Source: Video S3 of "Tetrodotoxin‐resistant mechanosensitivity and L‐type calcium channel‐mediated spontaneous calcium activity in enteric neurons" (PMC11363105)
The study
The authors examine how electrical activity in the enteric nervous system, the nerve network of the gut wall, develops in mice and relates to gut movement. They use calcium imaging, motility recordings, drugs and mechanical stimulation on gut removed from embryos, pups and adults.

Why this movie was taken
It belongs to the motility tests of tetrodotoxin (TTX, 1 µM), a blocker of voltage-gated sodium channels that silences nerve firing. It shows a segment of proximal midgut from an embryonic day 18.5 mouse, kept outside the body. The image is greyscale; the gut appears as a pale tube on black and its outline shows changes in diameter and shape. No calcium signal is reported here. The caption covers gut without and with TTX; small shifts in framing between first and last frames suggest separate clips, but this is unsure. The printed clock reads 00:00 to 02:58, probably minutes:seconds, and may restart between clips. Scale bar 500 µm. Genotype and frame interval are not stated.

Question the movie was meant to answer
How does the gut wall move at this stage, and does TTX change the timing or pattern of the movements?

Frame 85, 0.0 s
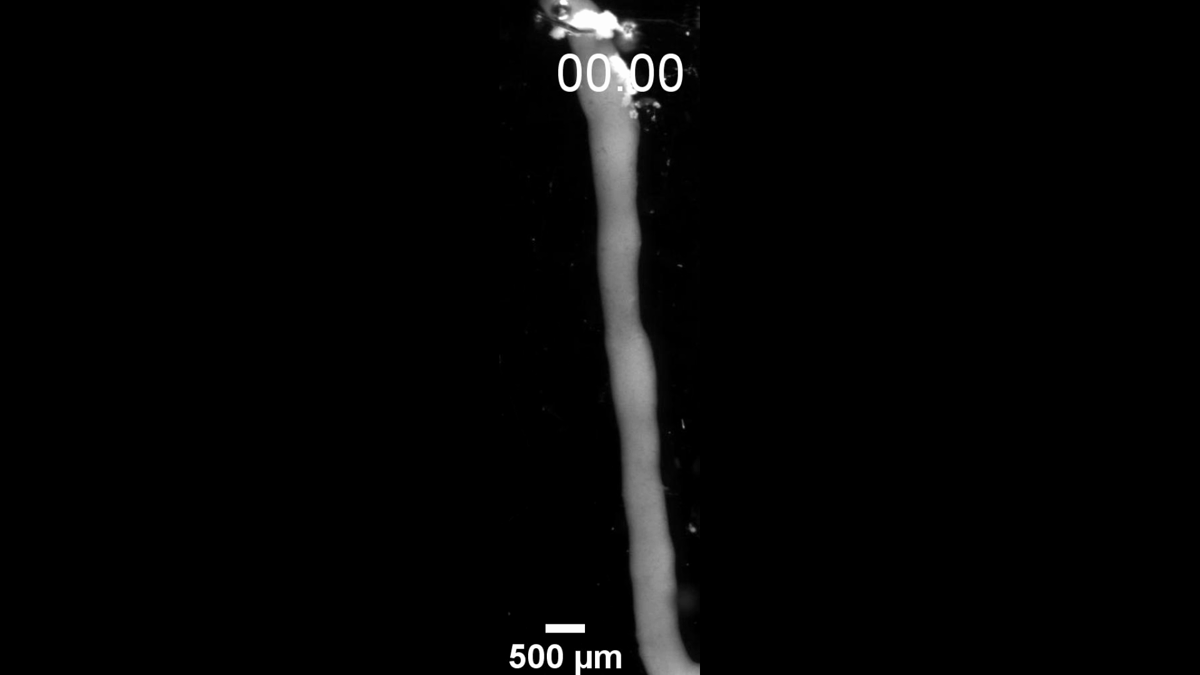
This is a length of proximal midgut, the future upper small intestine, from a mouse about a day before birth. Its wall is a layered tube: an epithelium inside, mesenchyme around it, then circular smooth muscle that narrows the lumen, a thinner and younger longitudinal layer that shortens the tube, and enteric ganglia between the two muscle layers. Smooth muscle contracts when calcium enters its cells, and electrical coupling lets that excitation pass along the wall as a travelling ring. In other work, early embryonic gut waves arise this way without nerves. Around this age in mice, interstitial cells of Cajal begin to supply pacemaker rhythm, and enteric neurons begin to influence the muscle. TTX stops sodium-dependent nerve spikes but largely spares calcium-driven muscle excitation, so movements that persist in it would point to a muscle or pacemaker origin.

The wall now holds a gently uneven calibre, roughly half a millimetre across, with a slightly narrower stretch in the upper-middle part giving way to a fuller one just beyond. No ring closes the tube. The narrowing is probably shallow circular-muscle contraction, but resting shape or uneven luminal content could look the same, and one frame cannot show whether it travels. Nor does it reveal whether TTX is present.

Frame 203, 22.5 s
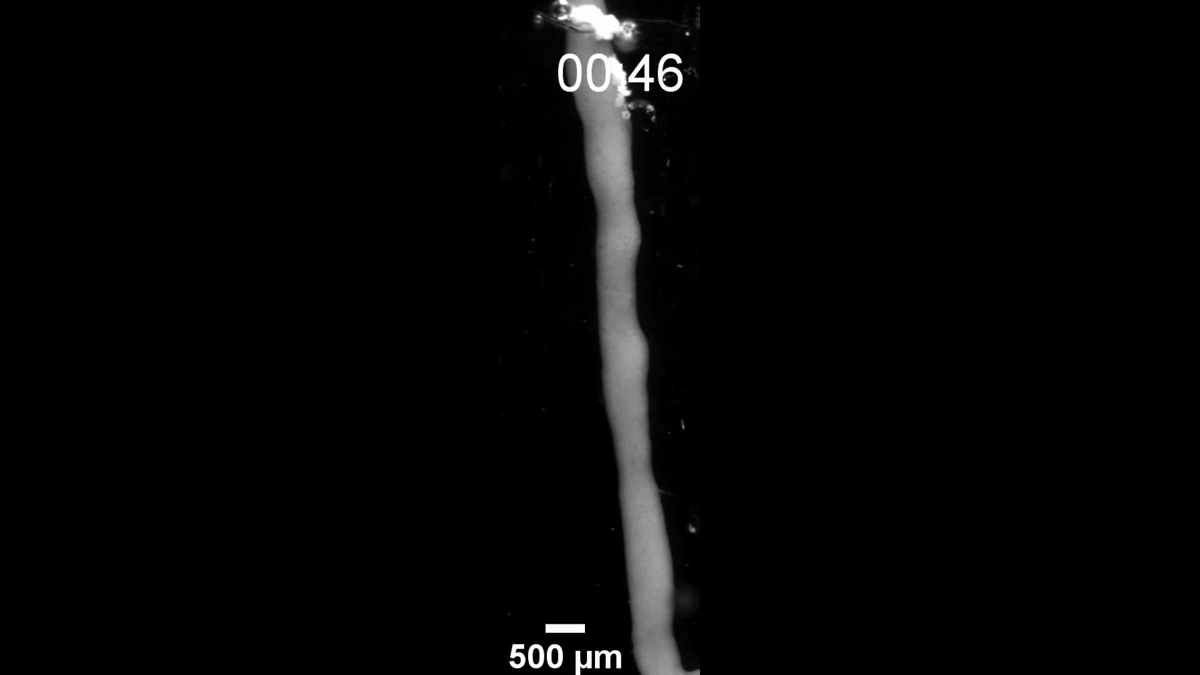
The circular muscle runs a fast train of travelling rings and then drops into slow, isolated ones, so this wall has at least two motor states. Until about 00:17 rings pass along the wall at close to 20 per minute, one every 3 s. Near the pinned end they run away from it at roughly 0.7 mm/s; below mid-tube most run toward it at about 0.5 mm/s. Movement this orderly is what electrically coupled muscle should produce, perhaps paced by interstitial cells of Cajal.

The train then stops within a few seconds. Near the pinned end the muscle goes on making single rings about 7 to 8 s apart, the one at 00:21 narrowing the wall by about a fifth while the segment beside it fills, probably with displaced fluid. In the lower-middle stretch single rings appear near 00:25, 00:37 and 00:46, and the first creeps toward the pinned end at only about 0.2 mm/s. The stretch between stays nearly still.

The abrupt stop could reflect nerve input or a change in muscle excitability; the outline cannot tell which.

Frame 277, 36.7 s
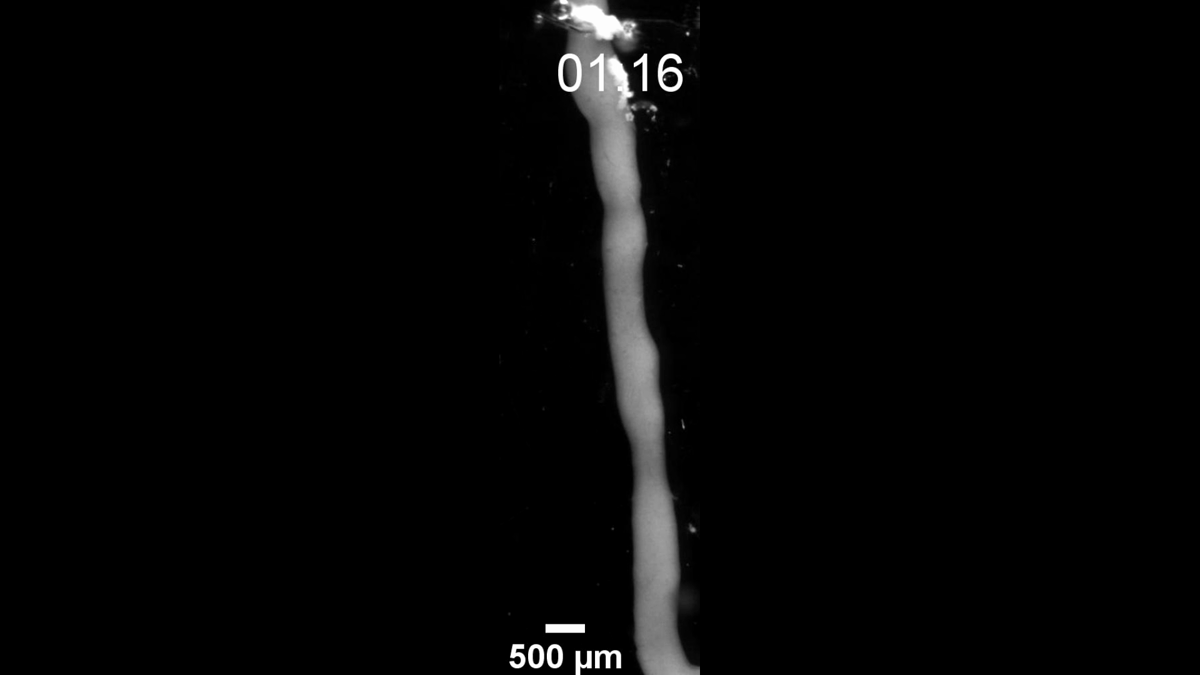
The circular muscle stays in its slow state for most of this interval, making separate rings rather than a train. The lower-middle stretch squeezes at about 00:46, 00:54, 01:01 and 01:10, some 7 to 9 s apart, and the wall near the pinned end contracts at its own times. Direction varies: the 00:46 ring had been moving away from the pinned end, whereas the one at 00:59 to 01:03 moves toward it, at about 0.2 mm/s. Local sites therefore probably fire in turn, each exciting only a millimetre or so of coupled muscle.

At 01:01 the lower-middle wall is squeezed to just under 0.4 mm, its tightest here. The neck at 01:16 looks about a third narrower than the segments on either side, but most of that difference is a standing narrowing; each beat removes only about a tenth of the local width. The two bulges in the upper half also persist, so they are resting shape or sustained tone.

From about 01:14 small rings farther from the pinned end begin to follow one another within 2 to 3 s, so excitability is rising there.

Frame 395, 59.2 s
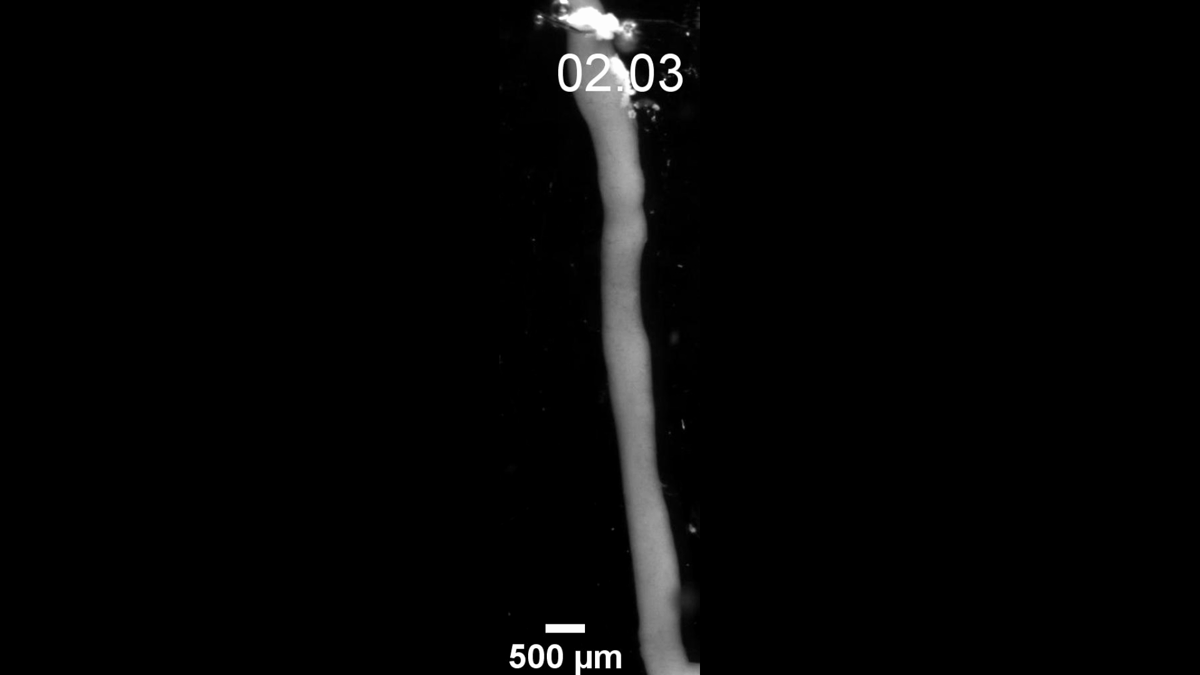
The circular muscle fires a second fast train, lasting from about 01:14 to 01:53, and the repeated squeezing of the lower-middle stretch belongs to it. The train begins in the lower half at close to 25 rings per minute and slows to about 20. The wall near the pinned end joins at about 01:28. In the lower-middle stretch each ring splits, one front running toward the pinned end and one away from it, so this site leads its neighbours. Late in the train the fronts travel at about 0.5 mm/s, slower than at its start, and roughly a millimetre beyond the site they meet rings arriving from farther along the gut.

Fronts that leave one site, meet and do not pass through each other fit coupled excitable cells, whether muscle alone or muscle paced by interstitial cells of Cajal. The later slowing of rate and conduction probably reflects growing refractoriness.

At about 01:53 the train stops. By 02:03 the lower wall is a smooth taper because it is between contractions, while the wall near the pinned end still makes isolated rings. What switches the train on and off cannot be seen; enteric nerves are one candidate.

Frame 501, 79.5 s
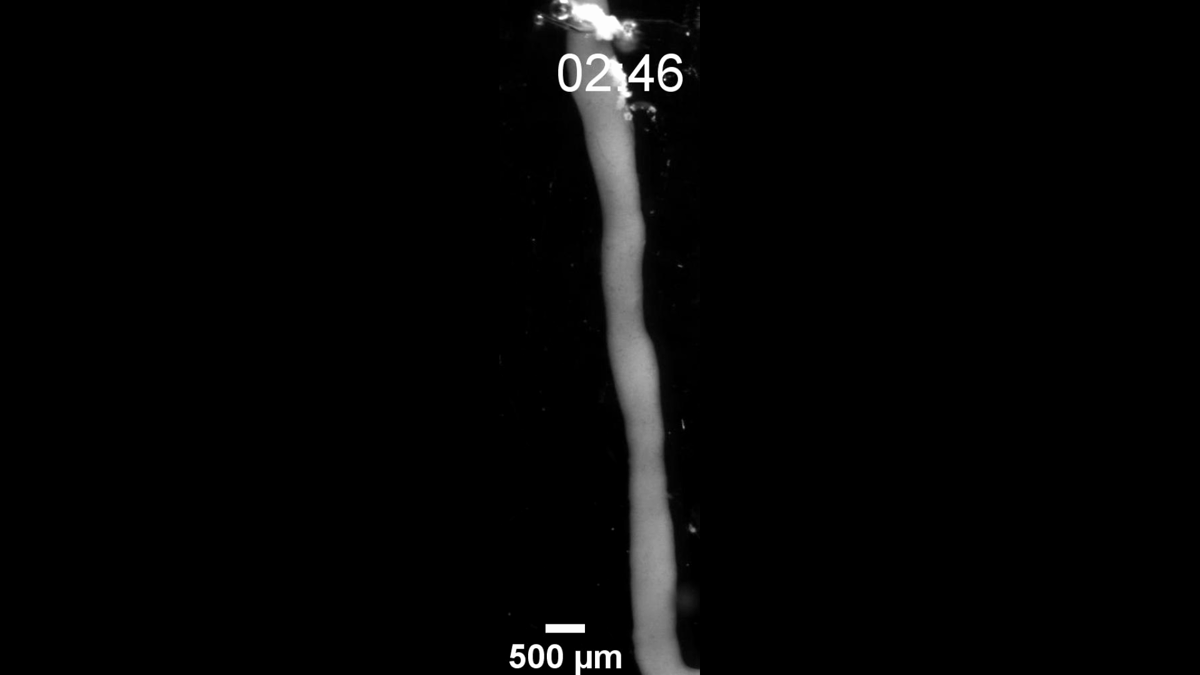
The circular muscle is back in its slow state, and no full new train has begun by 02:46. Rings return to the lower-middle stretch at about 02:11, 02:18, 02:26, 02:33 and 02:42, around 7 to 8 s apart. The wall near the pinned end contracts at a similar pace, and the upper-middle stretch is nearly still. Two of the lower rings, near 02:26 and 02:33, travel away from the pinned end, so slow rings are not tied to one direction. The same stretch that led the fast train also fires in the quiet phase, probably because its muscle or pacemaker cells are more excitable.

The ring at 02:42 squeezes the wall to about 0.4 mm, as deep as rings in the train, so the two states differ mainly in rate and in how far excitation spreads. The mid-tube segment fills by 02:38, probably with fluid displaced by muscle on either side.

From about 02:32 weak, faster ripples appear farther from the pinned end. They may be a spread of excitability, but they stay small.

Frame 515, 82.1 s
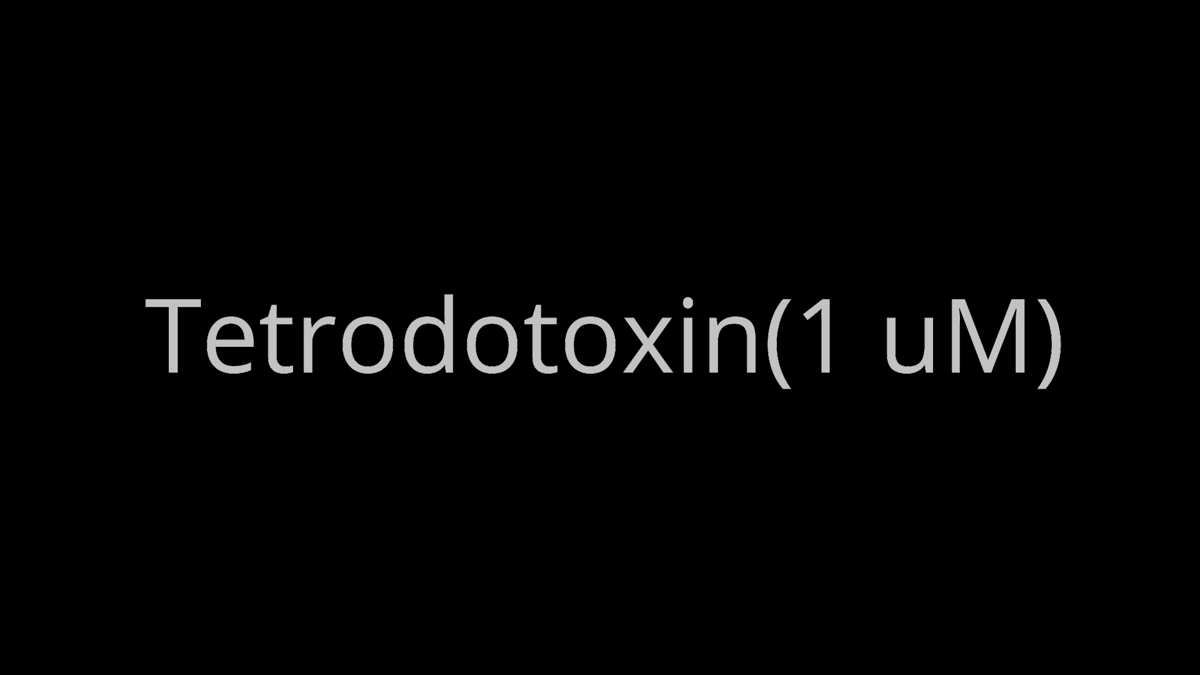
The gut is out of view here, because a title naming tetrodotoxin at 1 µM separates what came before from what follows. The contractions up to 02:46 were therefore most probably the untreated baseline. In that baseline the circular muscle alternated between fast trains of travelling rings, at about 20 to 25 per minute, and slower isolated rings 7 to 9 s apart, with nearly a minute between the end of one train and the start of the next. Enteric neurons were presumably still able to fire.

TTX plugs the pore of most voltage-gated sodium channels, so neurons should lose their action potentials while the calcium channels that drive smooth muscle stay available. If rings continue in the next clip, muscle or pacemaker cells can produce them without nerve spikes. If the alternation disappears, nerves were probably grouping the contractions: in adult mouse intestine TTX abolishes contraction clusters but leaves the underlying contractions (PMC7817771). The card does not say how long the drug was applied, so tissue drift between clips could also alter the movement.

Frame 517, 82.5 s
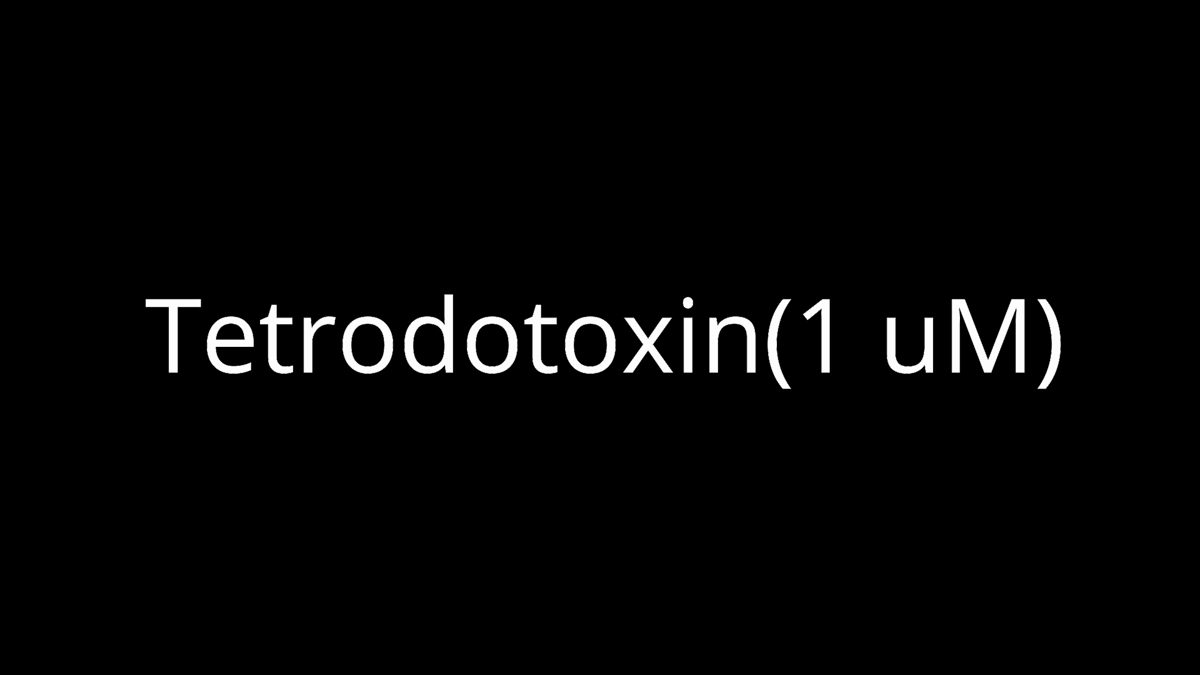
The gut is still out of view behind the tetrodotoxin title, so this interval adds nothing about how the wall moves or how the drug acts on it. The tissue's exposure time cannot be read from the title either, because the gap between recordings has been cut out.

When the tube returns, the most useful comparison will be whether the circular muscle still alternates between fast trains and slow, isolated rings. Persistence of both would place the alternation in muscle or pacemaker cells. Rings without alternation would suggest that sodium-dependent nerve spikes help switch the trains on or off. A change in resting calibre alone would be harder to interpret, since lost nerve input, shifted luminal fluid or re-positioning of the tube could each produce it.

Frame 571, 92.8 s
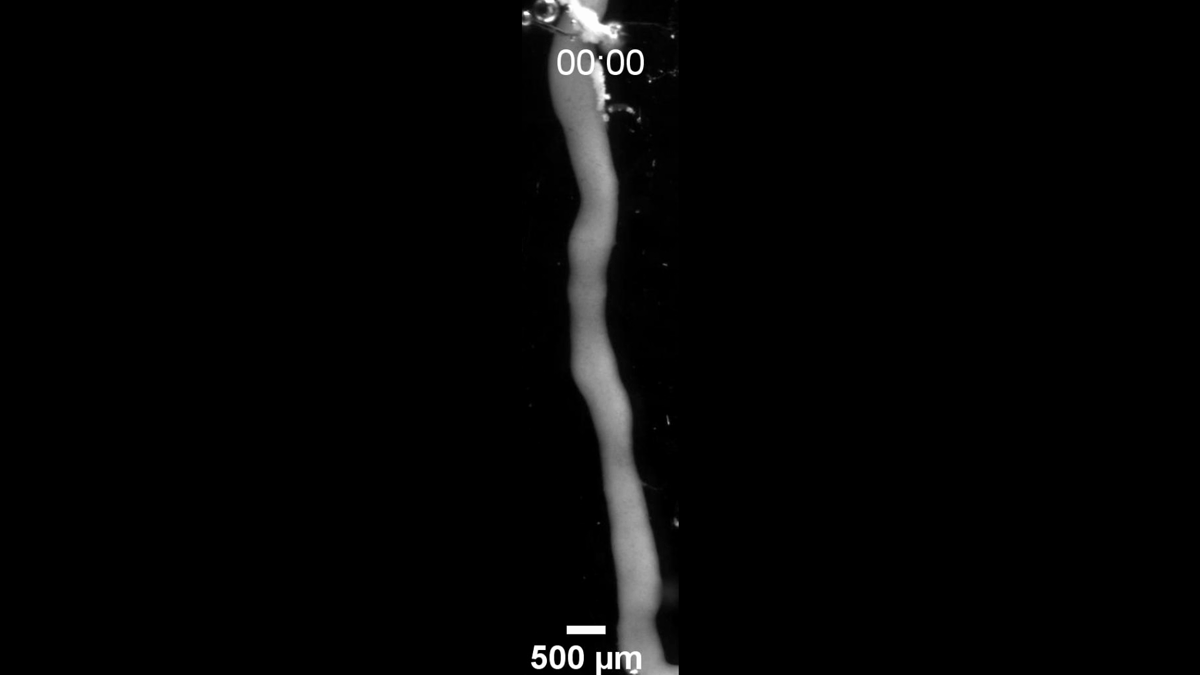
The gut is now under tetrodotoxin, with its clock restarted at 00:00, so this is a separate recording and the earlier clip was very probably the untreated baseline. Sodium-dependent nerve firing should be largely silenced, though the exposure time is still unstated.

The resting tube has changed shape. Its middle bows sideways by up to about a third of a millimetre, forming a mid-tube shoulder, while the specks around it and the parts near either end keep their places. The same preparation therefore lies in the same position, with its path about 1% longer. Mean width is about 4% less, at just over half a millimetre, so the wall has neither gone slack nor into spasm. A longer, thinner tube could result from slightly raised circular tone, from relaxed longitudinal muscle, or from fluid loss or drift during the unrecorded gap.

In the upper half a narrower, dimmer stretch lies between two fuller segments, as it did before. It is probably standing tone or resting shape, and one view cannot show whether rings continue.

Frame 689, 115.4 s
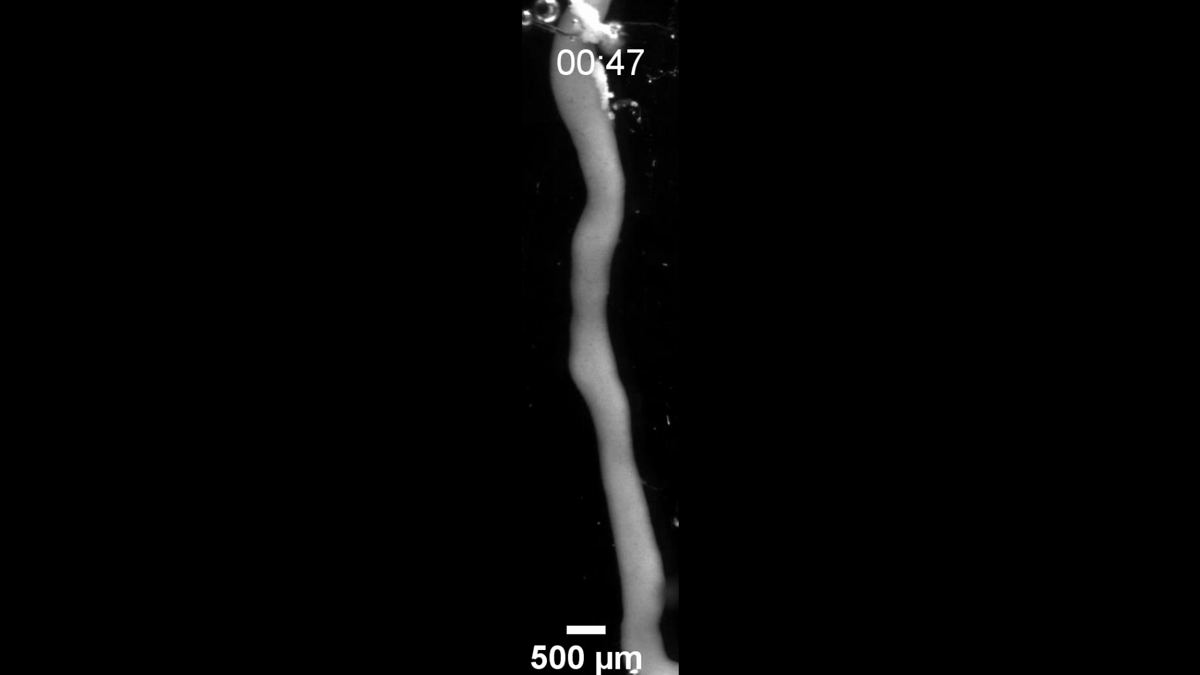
The circular muscle keeps contracting under tetrodotoxin, so these rings probably do not need sodium-dependent nerve firing, but it has settled into one steady pace. Below the mid-tube shoulder rings form at about 00:06, 00:13, 00:24, 00:30, 00:37 and 00:42, mostly 6 to 7 s apart. A second site just beyond answers most of them, 1 to 3 s later. Near the pinned end the wall beats every 5 to 6 s on its own schedule, so the two regions are probably separate sources, not stations on one travelling wave.

This pace resembles the slow phase of the baseline and is far below its trains of 20 to 25 rings per minute. No train appears so far, but 47 s is shorter than the gap between baseline trains, so this proves nothing yet.

The rings below the shoulder are about as deep as before the drug, near 30 µm or 7% of local width, so the muscle there has not lost strength. The narrow upper stretch hardly moves, consistent with standing tone or shape.

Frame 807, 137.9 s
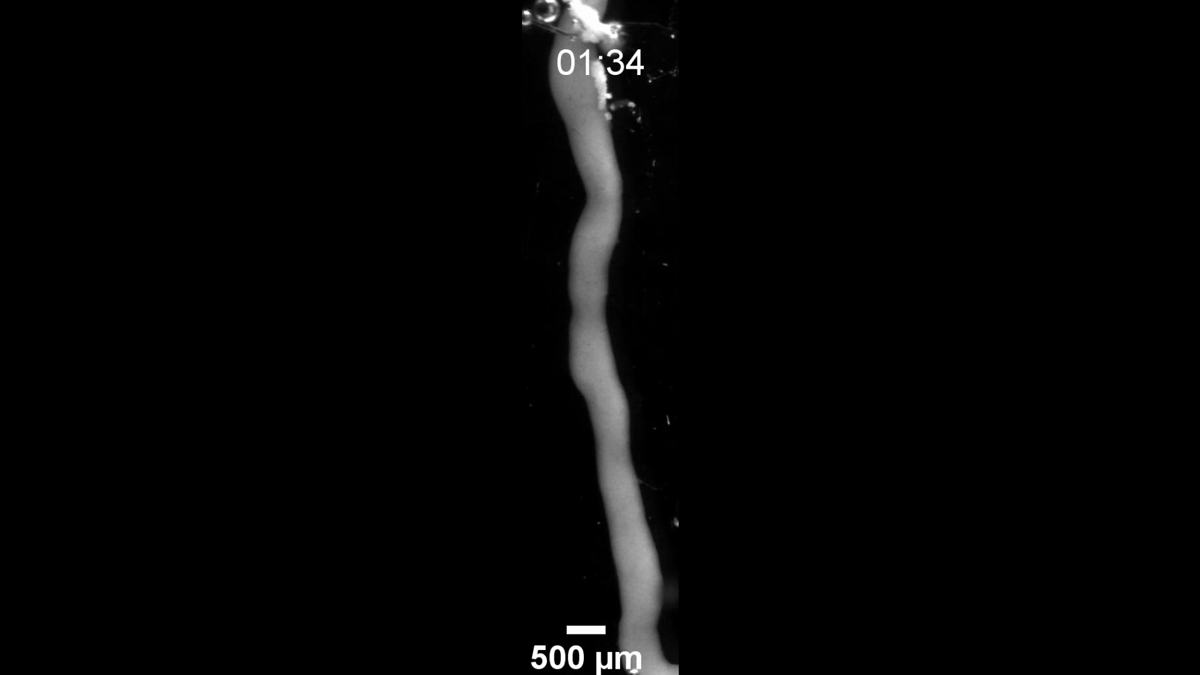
The circular muscle goes on beating at the same pace under tetrodotoxin, with no fast train, which strengthens the case that muscle or pacemaker cells drive these rings without nerve spikes. Below the mid-tube shoulder rings come at about 00:49, 00:55, 01:02, 01:08, 01:17, 01:23 and 01:30, mostly 6 to 7 s apart. At the second site just beyond they follow about 1 to 4 s later and spread both ways at about 0.6 mm/s, but the disturbance fades within about a millimetre. At baseline, fast trains passed along much of the tube, so excitation now reaches less far.

This is the same stretch that led baseline rings: a fine strand attached to the wall lies just beyond it in both clips. The preferred site is therefore probably a property of the wall itself and survives loss of sodium-dependent spikes.

The wall near the pinned end again beats separately, mostly 5 to 6 s apart. By 01:34 the recording has outlasted the 57 s gap between baseline trains, so a missing train is becoming meaningful.

